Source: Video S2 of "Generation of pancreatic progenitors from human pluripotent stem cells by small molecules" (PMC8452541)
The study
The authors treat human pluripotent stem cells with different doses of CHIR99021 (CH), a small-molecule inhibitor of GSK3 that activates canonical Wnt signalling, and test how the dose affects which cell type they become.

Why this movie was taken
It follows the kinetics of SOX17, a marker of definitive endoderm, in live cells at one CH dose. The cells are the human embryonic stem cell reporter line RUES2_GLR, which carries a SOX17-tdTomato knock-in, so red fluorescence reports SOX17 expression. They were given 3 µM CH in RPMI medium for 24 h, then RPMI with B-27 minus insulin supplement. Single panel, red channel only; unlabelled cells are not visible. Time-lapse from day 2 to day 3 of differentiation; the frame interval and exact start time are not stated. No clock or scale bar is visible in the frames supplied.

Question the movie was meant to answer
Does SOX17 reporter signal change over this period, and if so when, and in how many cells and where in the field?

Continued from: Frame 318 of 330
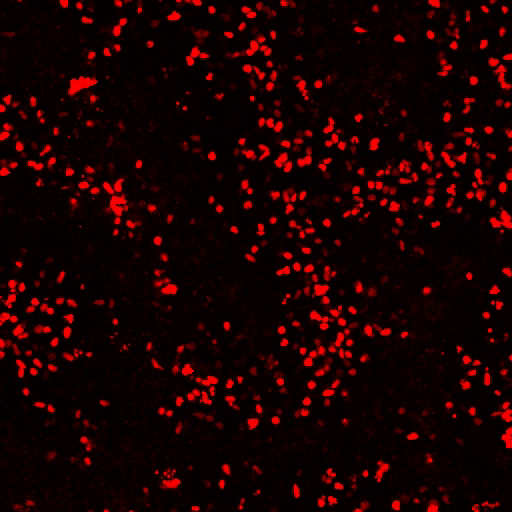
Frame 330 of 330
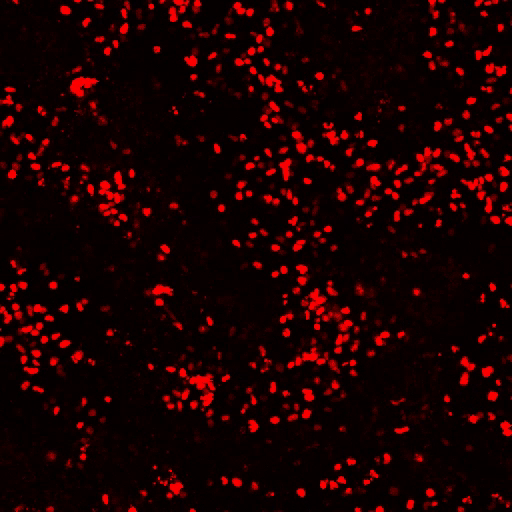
SOX17-positive cells end the movie still motile and patchily distributed, at roughly 510 to 570 sources. The left clump opens into separate rounded nuclei, so most of its members were living neighbours and not dying cells stuck together. In the right-hand group, nuclei briefly crowd into a mottled rosette and then separate, again fitting passing contact better than death. Elsewhere cells gather: the lower group tightens, and a short row forms below and right of centre. The upper-left clump stays compact but bends into a hook. Bead patches near the bottom edge persist.

Along the upper border of the dark area, three dim nuclei become slightly clearer, but no front enters. Overall, reporter signal rose from almost none, faintly in a few single cells by frame 48 and clearly in about ten by frame 67. Staggered onset in scattered cells plus division then outpaced visible death. From about frame 127 the population gained at a nearly steady rate rather than accelerating. Unlabelled cells leave the positive fraction unknown.

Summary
GSK3 inhibition by CH is known to stabilise β-catenin and push pluripotent cells toward a primitive-streak-like state, from which endoderm can arise. With no Activin listed, the cells probably supplied the Nodal-type signals themselves: in other hESCs, CH alone was followed within a day by NODAL expression [PMC4338295], and in this reporter line blocking Activin/Nodal signalling removed SOX17 [PMC9321663]. The Wnt pulse should have ended about a day before filming, so this movie shows a delayed downstream response.

SOX17 reporter was almost absent at frame 1. A few single cells rose faintly above background by frame 48, and about ten were clear by frame 67 (roughly 5 h in, if the movie spans exactly 24 h). Dimmer cells then joined gradually, giving about 30 sources by frame 97, 150–180 by 180, 370–400 by 259 and 510–570 at the end. Overlap, fragments and compression make these counts approximate. Positive cells migrated, divided from about frame 67 onward, and sometimes fragmented, probably by apoptosis. Neighbourhoods filled in without an advancing front, leaving mixed dense and sparse regions.

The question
Yes: SOX17 reporter signal increases strongly, from almost none to about five hundred positive nuclei. Frames 1 and 67 bracket the first clear onset, with faint forerunners at frame 48, and frames 97, 180, 259 and 330 show the continuing rise. Signal begins in separate cells across the field and later becomes dense in the centre, right and left. The area right of and below centre stays sparse: it ends with about 11 sources where an equal area just above holds about 38.

The movie answers whether and where clearly, but when and how many only partly. The file holds 55 recorded images, each shown for about six frames, or roughly 26 min apart if it spans 24 h, so faster events are missed. tdTomato maturation delays the readout, many nuclei saturate the display so their later brightness cannot be read, and invisible negative cells prevent any percentage. SOX17 alone also does not prove definitive endoderm, because some other lineages express it.

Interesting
Division alone probably cannot explain the early increase. Between frames 97 and 150, sources rose more than threefold in about 3.5 h on the assumed timing, far faster than cells double. From about frame 127 the gain was nearly constant, about 14 sources per recorded image, instead of speeding up as pure proliferation would. From frame 259 on, the rise is only about 1.4-fold in 5 h, which division could largely supply. Early recruitment giving way to proliferation is a reasonable reading (fairly sure of the first part, unsure of the second); migration into the field and undercounting in crowded regions could contribute. Lineage tracking with a constitutive nuclear label would separate these.

The reporter behaves as if bound to chromatin, showing plate-like bars and paired daughters (fairly sure). In this line a self-cleaving peptide is reported to release the fluorescent protein from SOX17 [PMC9321663], so the bars suggest that the fluorophore carries its own nuclear or chromatin tag. Such a label could outlast SOX17 itself and be inherited by daughters, so bright cells may no longer transcribe it. SOX17 immunostaining and nascent-RNA imaging in the same cells would test this.

Sparse areas persist beside dense SOX17-positive groups. They could hold another fate, such as mesoderm, lack Nodal signalling, or simply contain few cells (unsure). A nuclear stain with SOX17, TBX6 and phospho-SMAD2 staining would distinguish these, and Nodal-receptor inhibition would test dependence on endogenous signals.

